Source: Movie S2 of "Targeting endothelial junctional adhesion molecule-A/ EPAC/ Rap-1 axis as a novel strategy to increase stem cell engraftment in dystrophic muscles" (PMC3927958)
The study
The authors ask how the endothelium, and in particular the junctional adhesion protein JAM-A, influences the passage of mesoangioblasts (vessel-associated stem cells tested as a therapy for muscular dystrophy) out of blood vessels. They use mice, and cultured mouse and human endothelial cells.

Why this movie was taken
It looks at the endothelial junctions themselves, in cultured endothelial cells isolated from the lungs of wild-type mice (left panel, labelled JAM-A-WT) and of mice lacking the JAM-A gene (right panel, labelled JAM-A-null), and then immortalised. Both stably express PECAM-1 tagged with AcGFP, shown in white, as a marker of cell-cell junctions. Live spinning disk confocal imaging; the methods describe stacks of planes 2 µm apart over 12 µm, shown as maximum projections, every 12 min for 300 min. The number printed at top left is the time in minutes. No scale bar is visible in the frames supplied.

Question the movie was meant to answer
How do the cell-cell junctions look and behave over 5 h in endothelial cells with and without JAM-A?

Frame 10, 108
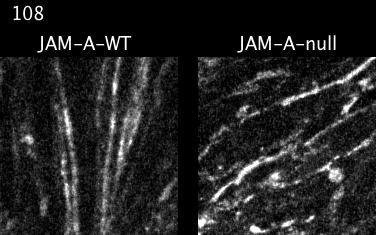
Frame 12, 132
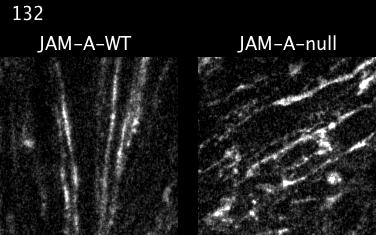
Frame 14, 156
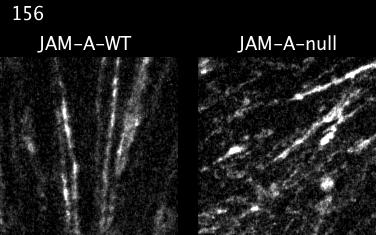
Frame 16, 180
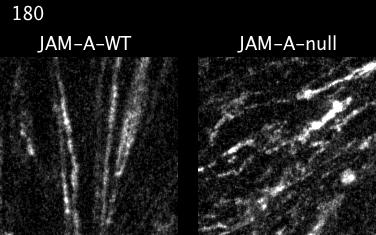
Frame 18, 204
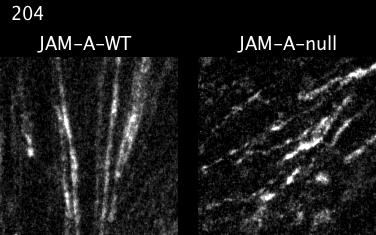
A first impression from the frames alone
A null contact travels along its axis, compacts, then reverses. Seen: the contact built by 108 min moves forward along its axis through 156, compacts to a thick bar by 180, draws back from 192, and the bar and mesh there move further back from 228 to 252. Inference: cells may shuttle back and forth along their neighbours, or a contractile pulse may gather and release overlapped membrane. Without JAM-A, front-rear polarity of an elongated cell might be less fixed. Identity of the contact across the bar and mesh stages is only probable.

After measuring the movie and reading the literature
Junction signal slides along cells, then returns
In one filmed field of endothelial cells lacking JAM-A, junction signal along one line of stretched cells shifted about 20 micrometres one way and later back, as if cell ends crept and reversed, but it could not be followed as one contact through the turn.

The test this finding most needs came out against it: the contact cannot be followed as one object through its turn. The bar at 192 min matches the next three frames no better than unrelated frames, even when the dim frame at 204 min is skipped, and the later mesh is tracked at only one of three steps, with almost no shift. What remains is a directed shift of junction signal, seen once, in 1 lane of 1 null field.

That shift is real. The rear end of the long contact advances about 19 um in 36 min, and the lane centroid moves about 60 px to the upper right by 168 min. Signal then moves back, reaching the starting region by 276-300 min. The forward-then-back swing survives correction for choosing lane and window (0 of 300 shuffles, or p 0.01 with longer segments). Stage drift does not explain it.

Several measurements weaken it. Only 4 of 7 forward steps carry the direction, and one step carries much of the return, with the next step opposite. Shortening is clear only from 156 to 192 min, and the contact loses about a quarter of its signal as it shortens. The earlier backward run at 0-84 min is only suggestive.

Controls are thin. Directed swings pass in 3 or 4 of 5 overlapping null lanes and 1 of 5 WT lanes; the second null movie gives no repeat that survives correction, but is short.

The likeliest biology is elongated cells or cell ends creeping and reversing along neighbours while rebuilding overlap. No cell body is labelled, so this is inference, and an ordered wave of contact assembly remains open. Neither contraction nor any effect of JAM-A on polarity was tested.

It is ordinary in kind. Aligned endothelial cells reverse without turning at similar speed; JAM-A-deficient endothelial cells are cited as more motile, although JAM-A loss slows cells in epithelial sheets; overlap sheets that cluster into junctions are known. The source paper says null junctions are continuously formed and disrupted, and Fig 5B shows the stages as stills, without naming travel or reversal.

A cytoplasmic label at 1 min per frame, in many fields of both genotypes with JAM-A put back, would decide between moving cells and a wave of assembly.

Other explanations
1. Separate contacts assemble and fade in an ordered sequence, with no moving cell. For: identity fails at f16-f20 and mostly in the mesh; authors describe continual formation and disruption. Against: rear-end matches on the forward leg. Random in-place flicker is rejected, but an ordered wave is not tested by any measurement here. About 0.27.

2. Junction-associated lamellipodia: an overlap sheet extends, retracts and clusters. For: broad mesh at f20-24; JAIL plaques overlap a neighbour then cluster into junctions. Against: the related fish lamellipodia last about 6 min, legs here about 60-100 min; no actin or VE-cadherin label. About 0.17 as the main cause; may coexist.

3. Contractile pulse. For: shortening at f14-f17. Against: summed component signal falls, the rear advances over many frames, tension is not reported. About 0.04.

4. Drift, focus or display. Against; the return survives removal of dim f18. About 0.02.

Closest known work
Nearest opened: PMC9120158. HUVEC monolayers on grooves: no marked front-to-back asymmetry, spontaneous reversal without turning, about 30 um/h, frequent neighbour exchange. Same: axial motion and reversal in aligned endothelium. What is left as new: only the junction-label view, with shortening near the turn, in one JAM-A-null lane.

PMC8784505 (opened): states JAM-A-deficient endothelial cells have increased motility with longer protrusions, citing Bazzoni 2005, whose title says JAM-A prevents spontaneous and random motility (original not opened). In MDCK collectives JAM-A loss lowered motility and directionality, which goes against a simple rule.

PMC6119192 (passages): junction-based lamellipodia, about 6 min, fish. PMC5738342 (passages) and PMC7815704 (passages): overlap plaques retract and cluster into junctions.

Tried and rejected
One contact tracked through bar and mesh: failed, including when skipping dim f18. Front-hook template track: jumps between parallel contacts. Wide-strip registration: low scores, 24-35 px jumps. Compaction at constant signal: withdrawn, component signal falls 145 to 107. Firm three-leg oscillation: withdrawn, first leg p up to 0.108. Clean absence in WT: not claimed, 1 of 5 WT lanes has a directed run (p 0.007-0.013) and one sparse lane a 53 px centroid range. sd11 kymograph saturated, replaced by the lane test. Drift or focus as whole cause: rejected.

